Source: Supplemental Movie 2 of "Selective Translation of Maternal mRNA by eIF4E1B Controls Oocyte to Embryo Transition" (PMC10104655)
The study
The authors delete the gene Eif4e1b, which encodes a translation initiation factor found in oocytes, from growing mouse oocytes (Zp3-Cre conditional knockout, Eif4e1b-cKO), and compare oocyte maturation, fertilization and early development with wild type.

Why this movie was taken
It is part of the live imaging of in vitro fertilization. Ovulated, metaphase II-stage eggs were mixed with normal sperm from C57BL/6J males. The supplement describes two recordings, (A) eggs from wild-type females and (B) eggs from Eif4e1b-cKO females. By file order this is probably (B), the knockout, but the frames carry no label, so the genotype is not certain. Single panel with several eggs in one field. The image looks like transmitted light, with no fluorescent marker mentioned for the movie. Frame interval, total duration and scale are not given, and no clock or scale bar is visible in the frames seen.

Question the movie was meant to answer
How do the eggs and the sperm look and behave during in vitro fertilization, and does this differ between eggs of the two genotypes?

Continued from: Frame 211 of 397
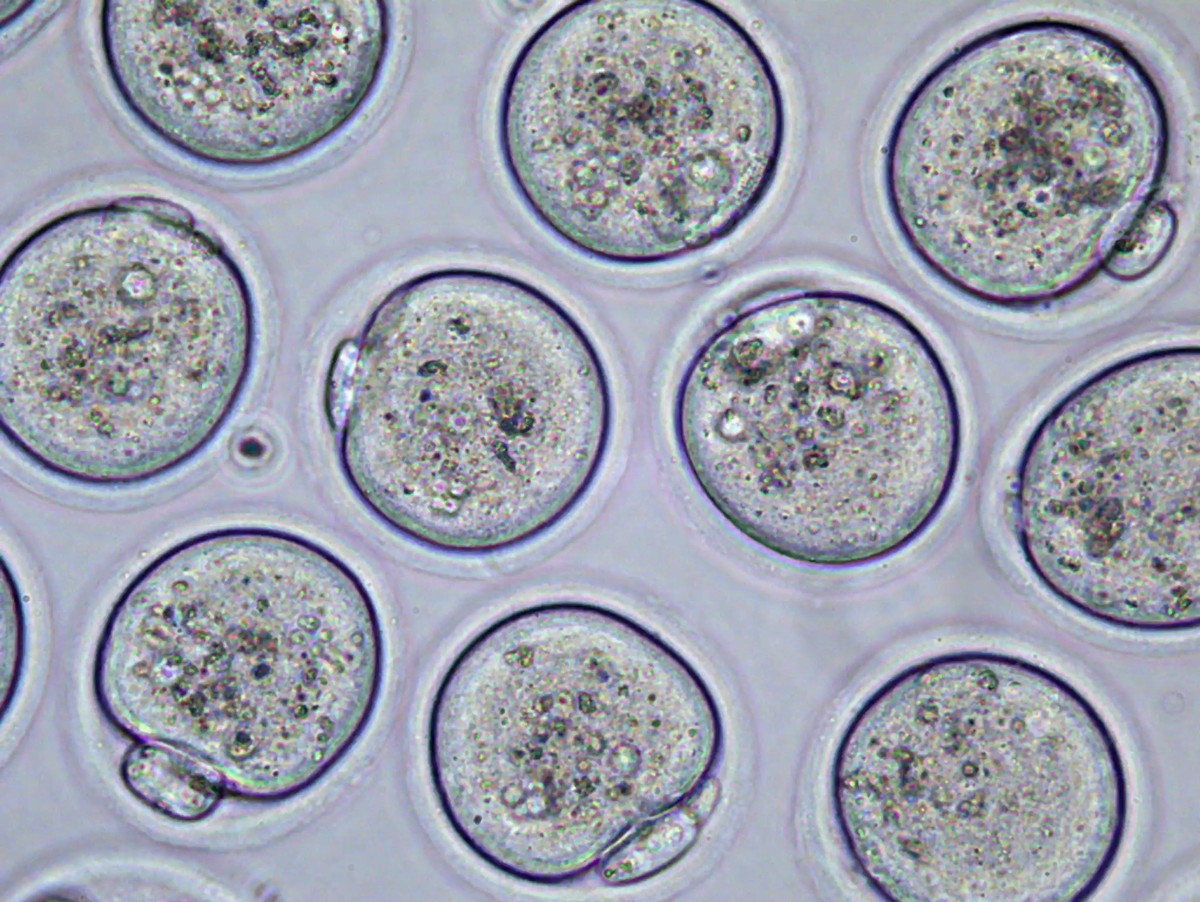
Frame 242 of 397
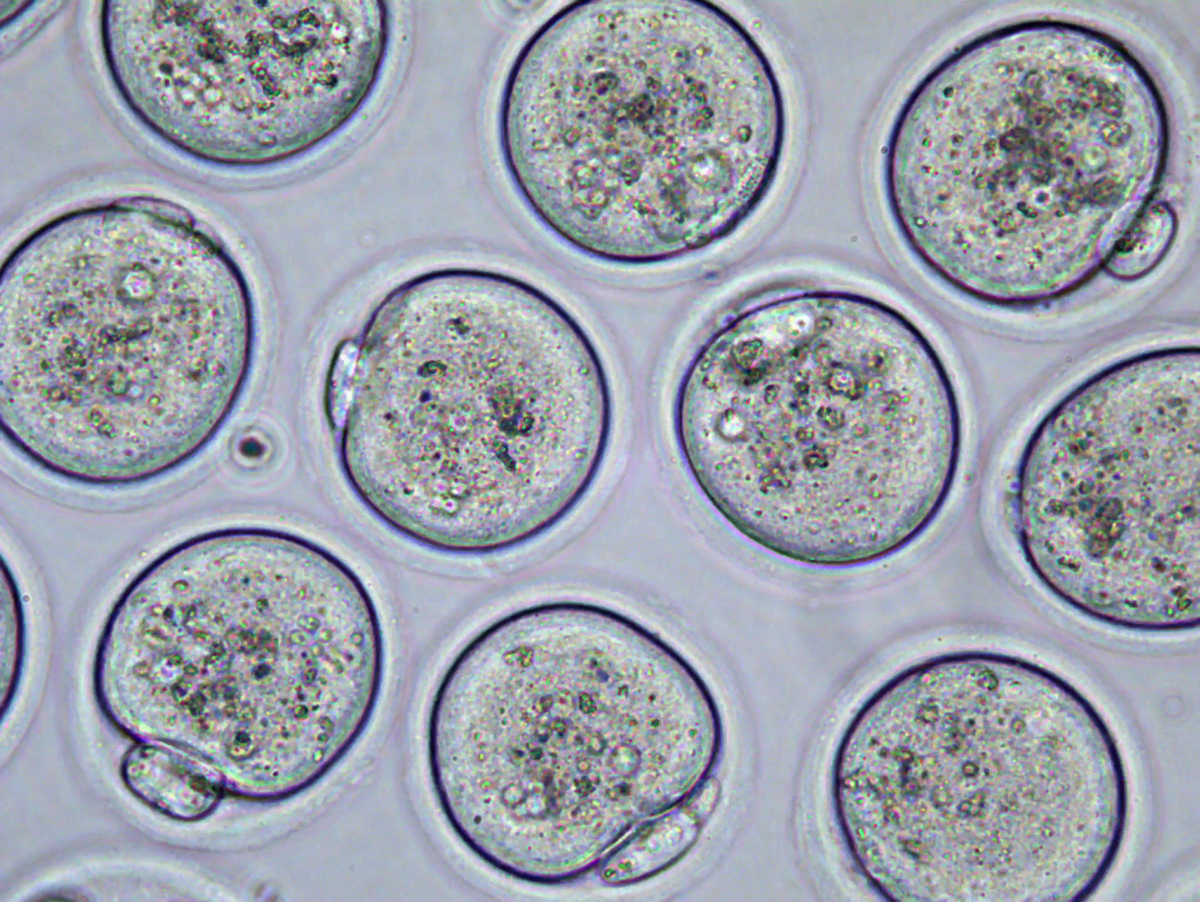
The eggs again show no visible step out of metaphase II. Their outlines, first polar bodies and individual granules stay in place, and the lower-left egg keeps the same indentation beside its polar body. No second polar body or pronucleus has formed, and with the elapsed time unknown this still cannot be read as failed activation or an effect of EIF4E1B loss.

The upper-middle egg still trembles faintly every four to five frames, more than its neighbours, which would fit an unseen sperm beating against it but does not show one. The small body between this egg and the egg below it fades again without entering a zona, and the dark body near the left-hand egg is unchanged. Inside the eggs, granules shift by only about a tenth of a micrometre. Mouse eggs contain actin networks and abundant fibrous cytoplasmic lattices [PMC2935378], which may hold organelles back, so over a short span they would probably stay put even in a healthy cell.

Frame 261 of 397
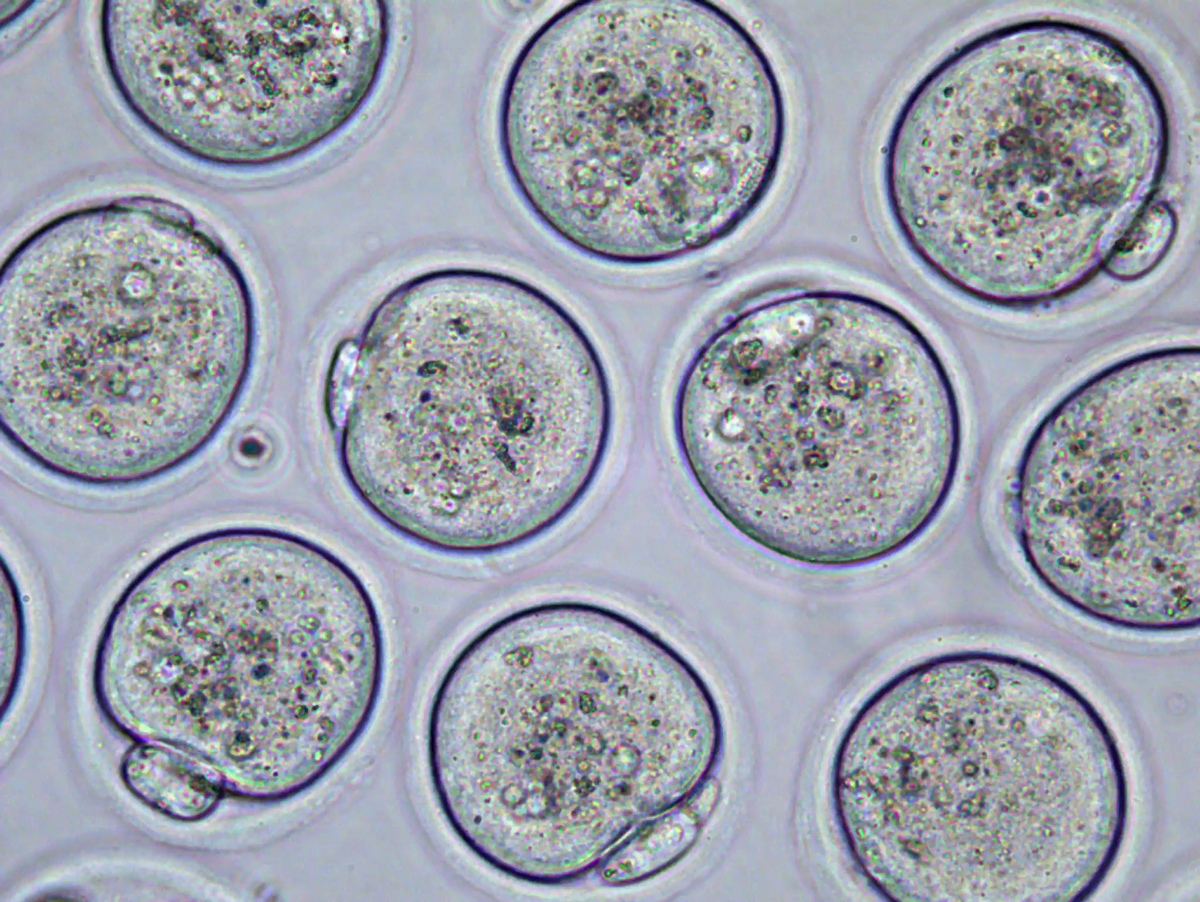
The eggs again show no visible step out of metaphase II. In the right-central egg, large vacuoles and dark granules stay crowded toward one side, leaving finer-textured cytoplasm opposite, and this uneven layout neither spreads nor tightens. The smoother area cannot be read as a spindle or pronucleus without a label or a clear boundary. Across the group, cell outlines stay smooth and intact, so no egg is visibly lysing or fragmenting, although coarse contents could still mean poor quality. Still, an intact outline does not prove that an egg is alive or able to respond to sperm.

The small body between this egg and its upper neighbour looks slightly clearer again but stays outside the zona. Repeated fading and return fits tilting or focus change better than penetration. No sperm response, and no effect of EIF4E1B loss, can be inferred.

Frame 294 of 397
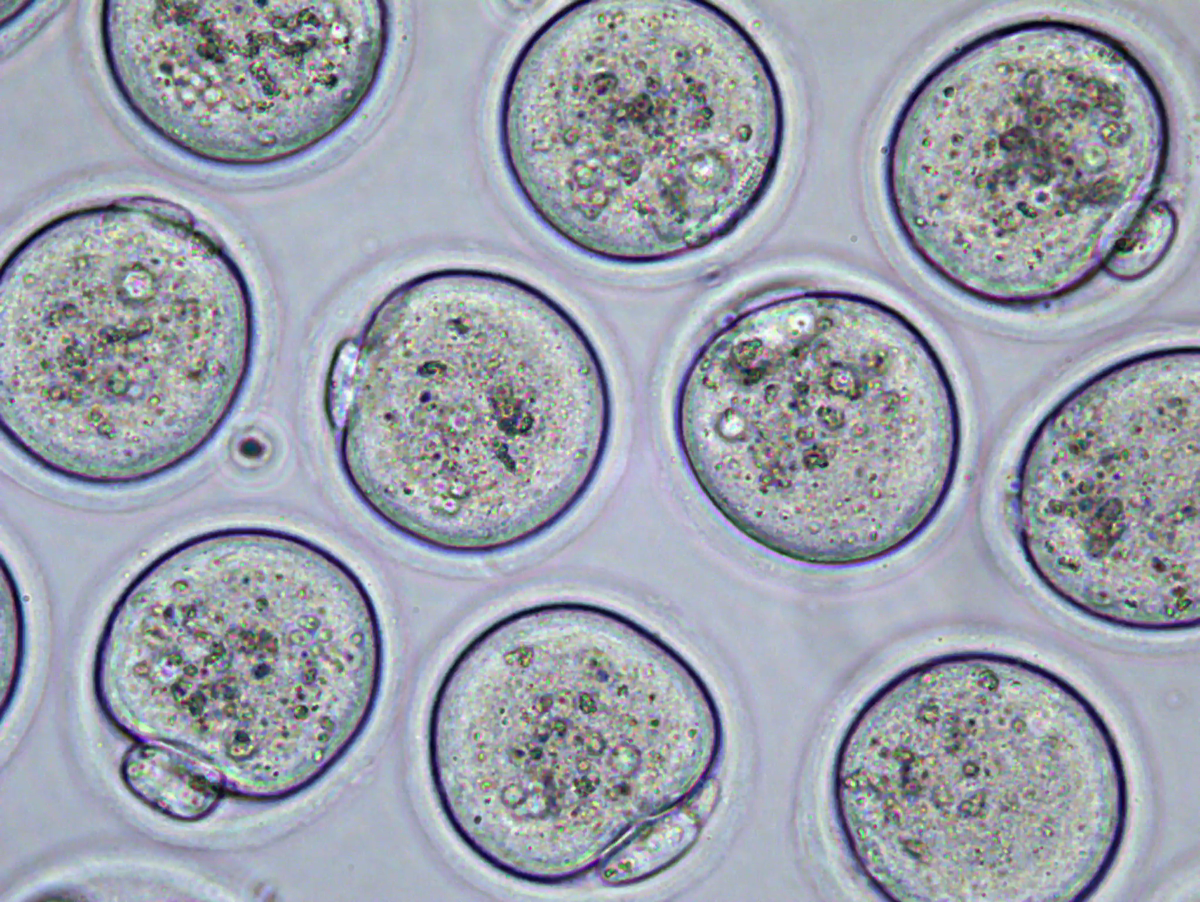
The eggs again show no visible step out of metaphase II: outlines, polar bodies and granules hold their places, and the lower-left egg stays indented beside its polar body. No second polar body or pronucleus forms, and the dark body near the left-hand egg changes no more than flicker.

If the movie does cover only seconds to minutes, as the fixed granules suggest, the fair question is less whether meiosis advances than whether sperm are engaging the eggs. In the companion recording, sperm beat and change place from frame to frame between membrane and zona in several eggs. The same kind of movement would be plain here if it were in focus, yet none appears. These eggs thus lack a visible crowd of active sperm under their zonae. That would fit a working block to sperm entry, as expected of wild-type eggs, but also few sperm, weak zona binding, or loose sperm washed away. Without a sperm count and a confirmed genotype, I cannot choose between these.

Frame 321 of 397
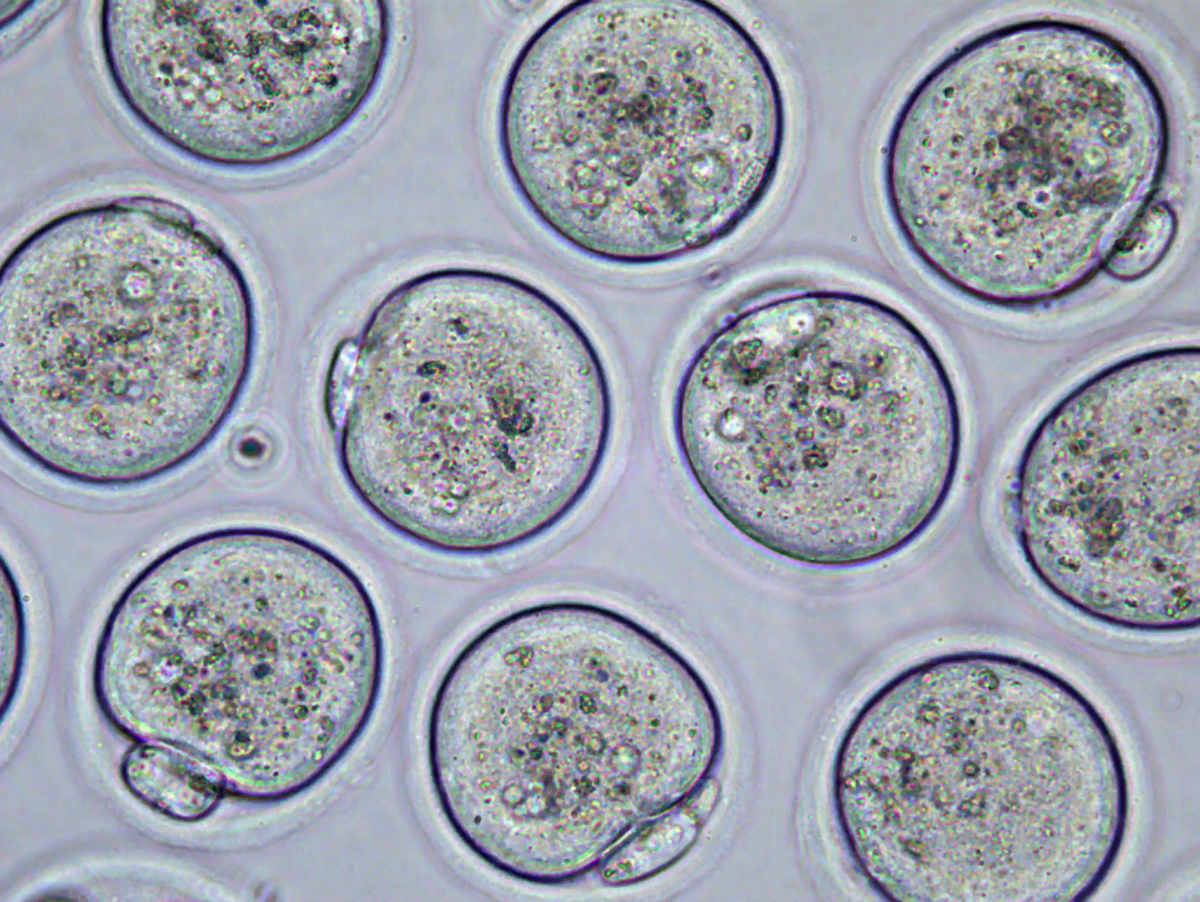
The eggs took no visible step out of metaphase II. Outlines, granules and first polar bodies hold their places, and no second polar body or pronucleus forms. In the lower-left egg, even the fine granules inside the large polar body and the curve of the indented cortex beside it are unchanged, so neither cell is visibly contracting or swelling. This adds no evidence for or against an EIF4E1B defect while the real time covered remains unknown.

A few small dark specks lie along the edge of the far-right egg, between its membrane and zona, and they also stay put. They could be polar body fragments, debris or motionless sperm heads, but without tails or movement I cannot tell. The dark body near the left-hand egg keeps its shape. Nothing shows sperm swimming, crossing a zona or fusing.

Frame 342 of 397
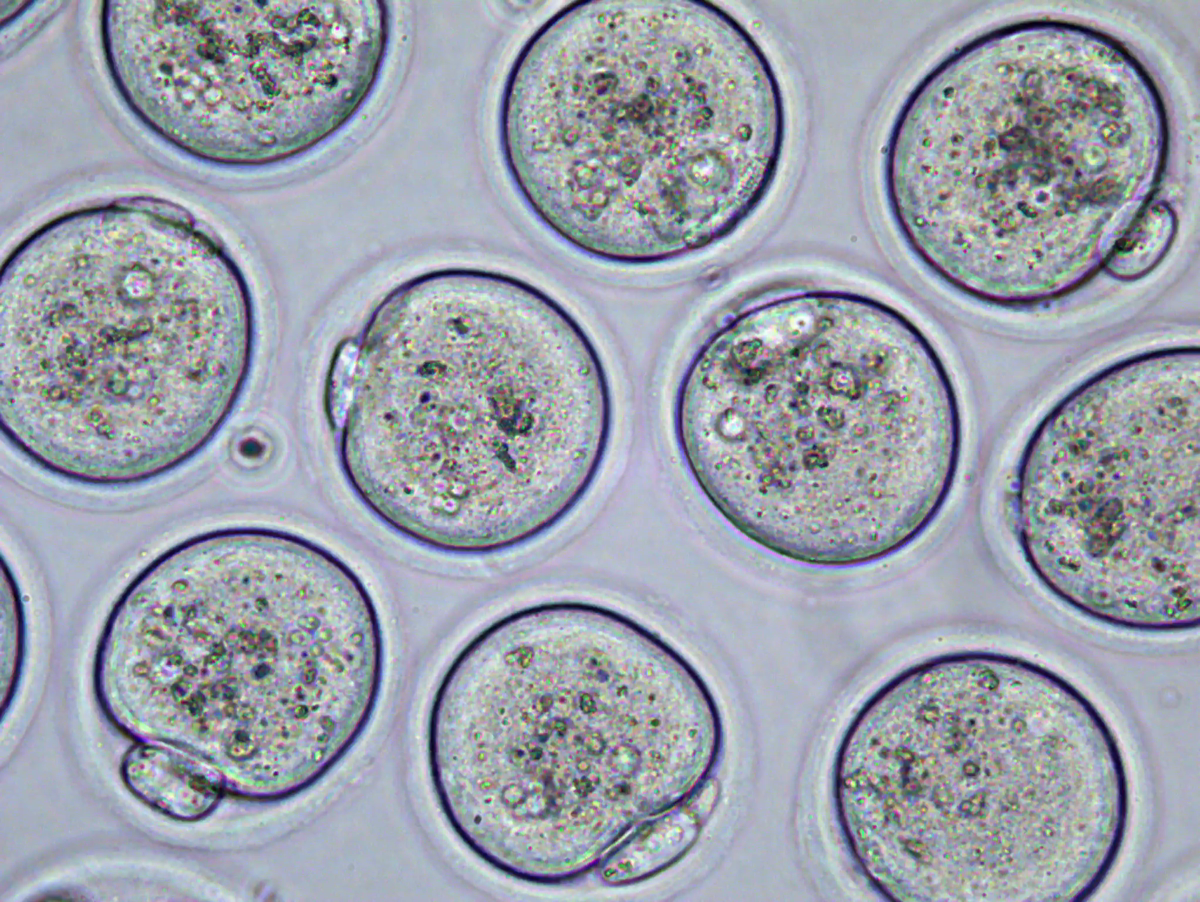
The eggs again show no visible step out of metaphase II. Outlines, granules and first polar bodies keep their places, and no second polar body or pronucleus appears. This still fits a short span of real time, and says nothing about whether EIF4E1B loss alters activation.

Two details bear on sperm. The faint trembling of the upper-middle egg has sunk nearly to the level of its neighbours; if an unseen sperm caused it, that sperm has slowed, detached or moved. Beside the large polar body, the outer zona of the lower-left egg carries a faint, uneven patch of material that stays fixed. It could be sperm heads lying out of focus, or leftover cumulus matrix or debris. Without tails or beating I cannot tell, so weak binding to this zona is not shown either. The dark body near the left-hand egg changes only within flicker, and nothing is seen swimming, crossing a zona or fusing.

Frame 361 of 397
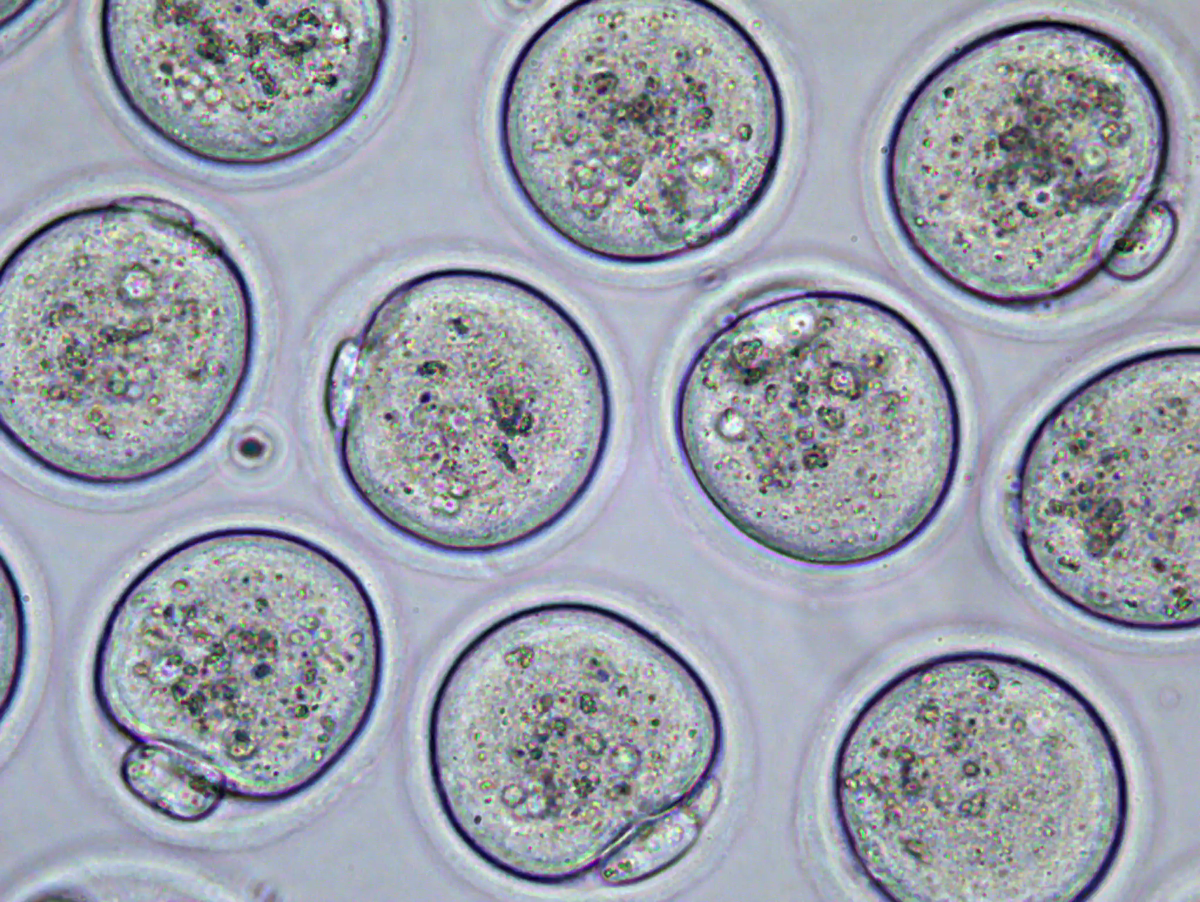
The eggs again show no visible step out of metaphase II. Outlines, cortical indentations and individual granules keep their places, and no second polar body or pronucleus forms, so the evidence on EIF4E1B is unchanged.

The polar body of the lower-middle egg has a larger granular part and a small, clear lobe at one end, and both keep their shape throughout this interval. The lobe could be a fragment of the first polar body, which commonly breaks up in mice, or a bulge of the same cell squeezed under the zona. It is probably not a second polar body, since it did not form during this interval and no pronucleus accompanies it, but only a DNA label could settle that.

The dark body near the left-hand egg changes only within flicker, and I see no sperm swimming or entering a zona.

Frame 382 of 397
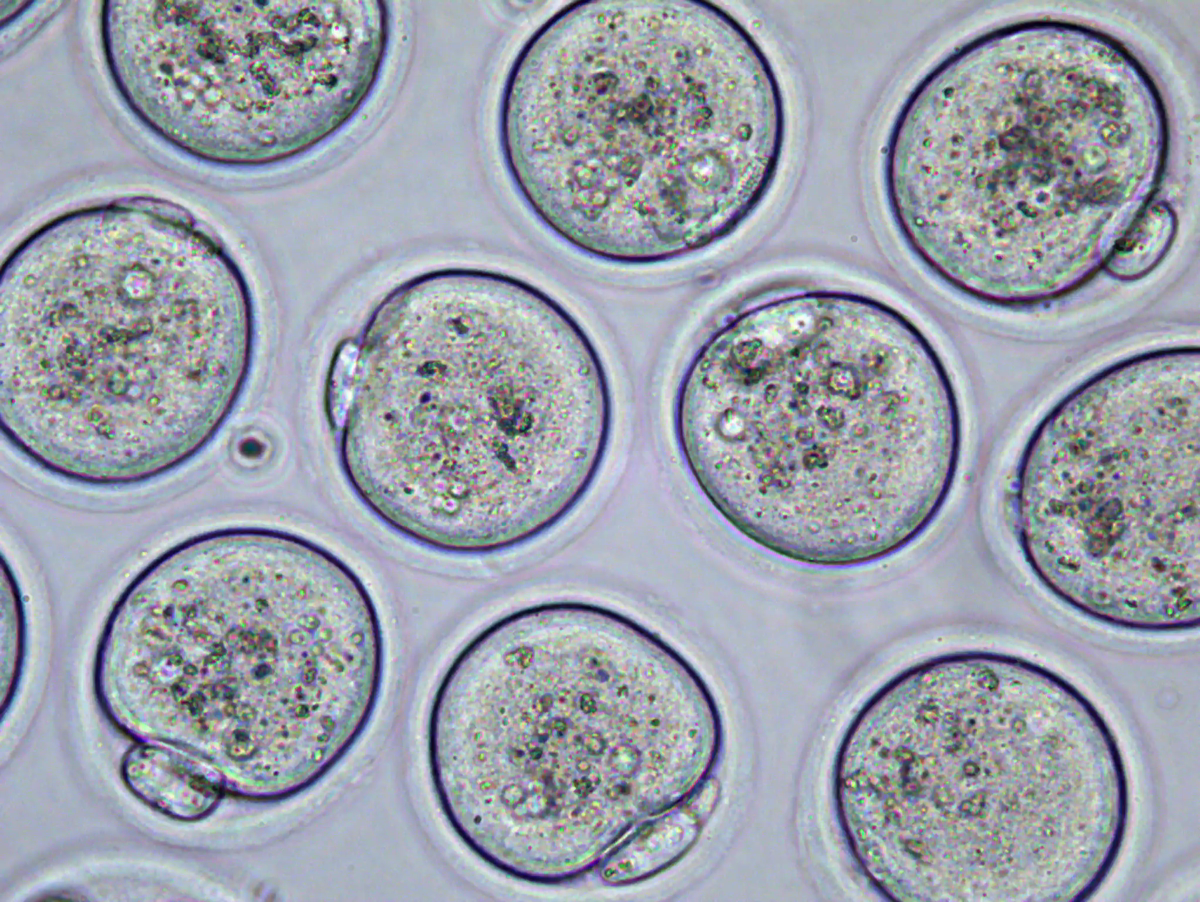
The eggs again show no visible step out of metaphase II. Outlines, polar bodies and granules keep their places, and no second polar body or pronucleus forms, so the evidence on EIF4E1B is unchanged.

The right-central egg has a faint, flattened crescent between its membrane and zona, next to the bright vacuoles. It is probably a first polar body lying out of focus, and it keeps its shape throughout. In mouse eggs the metaphase II spindle usually forms under the cortex near the first polar body, although that body can drift later. The vacuoles and dark granules crowd this side, while the smoother cytoplasm lies away from it, which gives a further reason not to read the smooth area as the spindle region.

The small body outside this egg's zona looks fainter again and slides just under 1 µm along the gap between the eggs. It gets no closer to either membrane, so this fits passive drift rather than a sperm working inward. I see no sperm swimming, penetration or fusion.

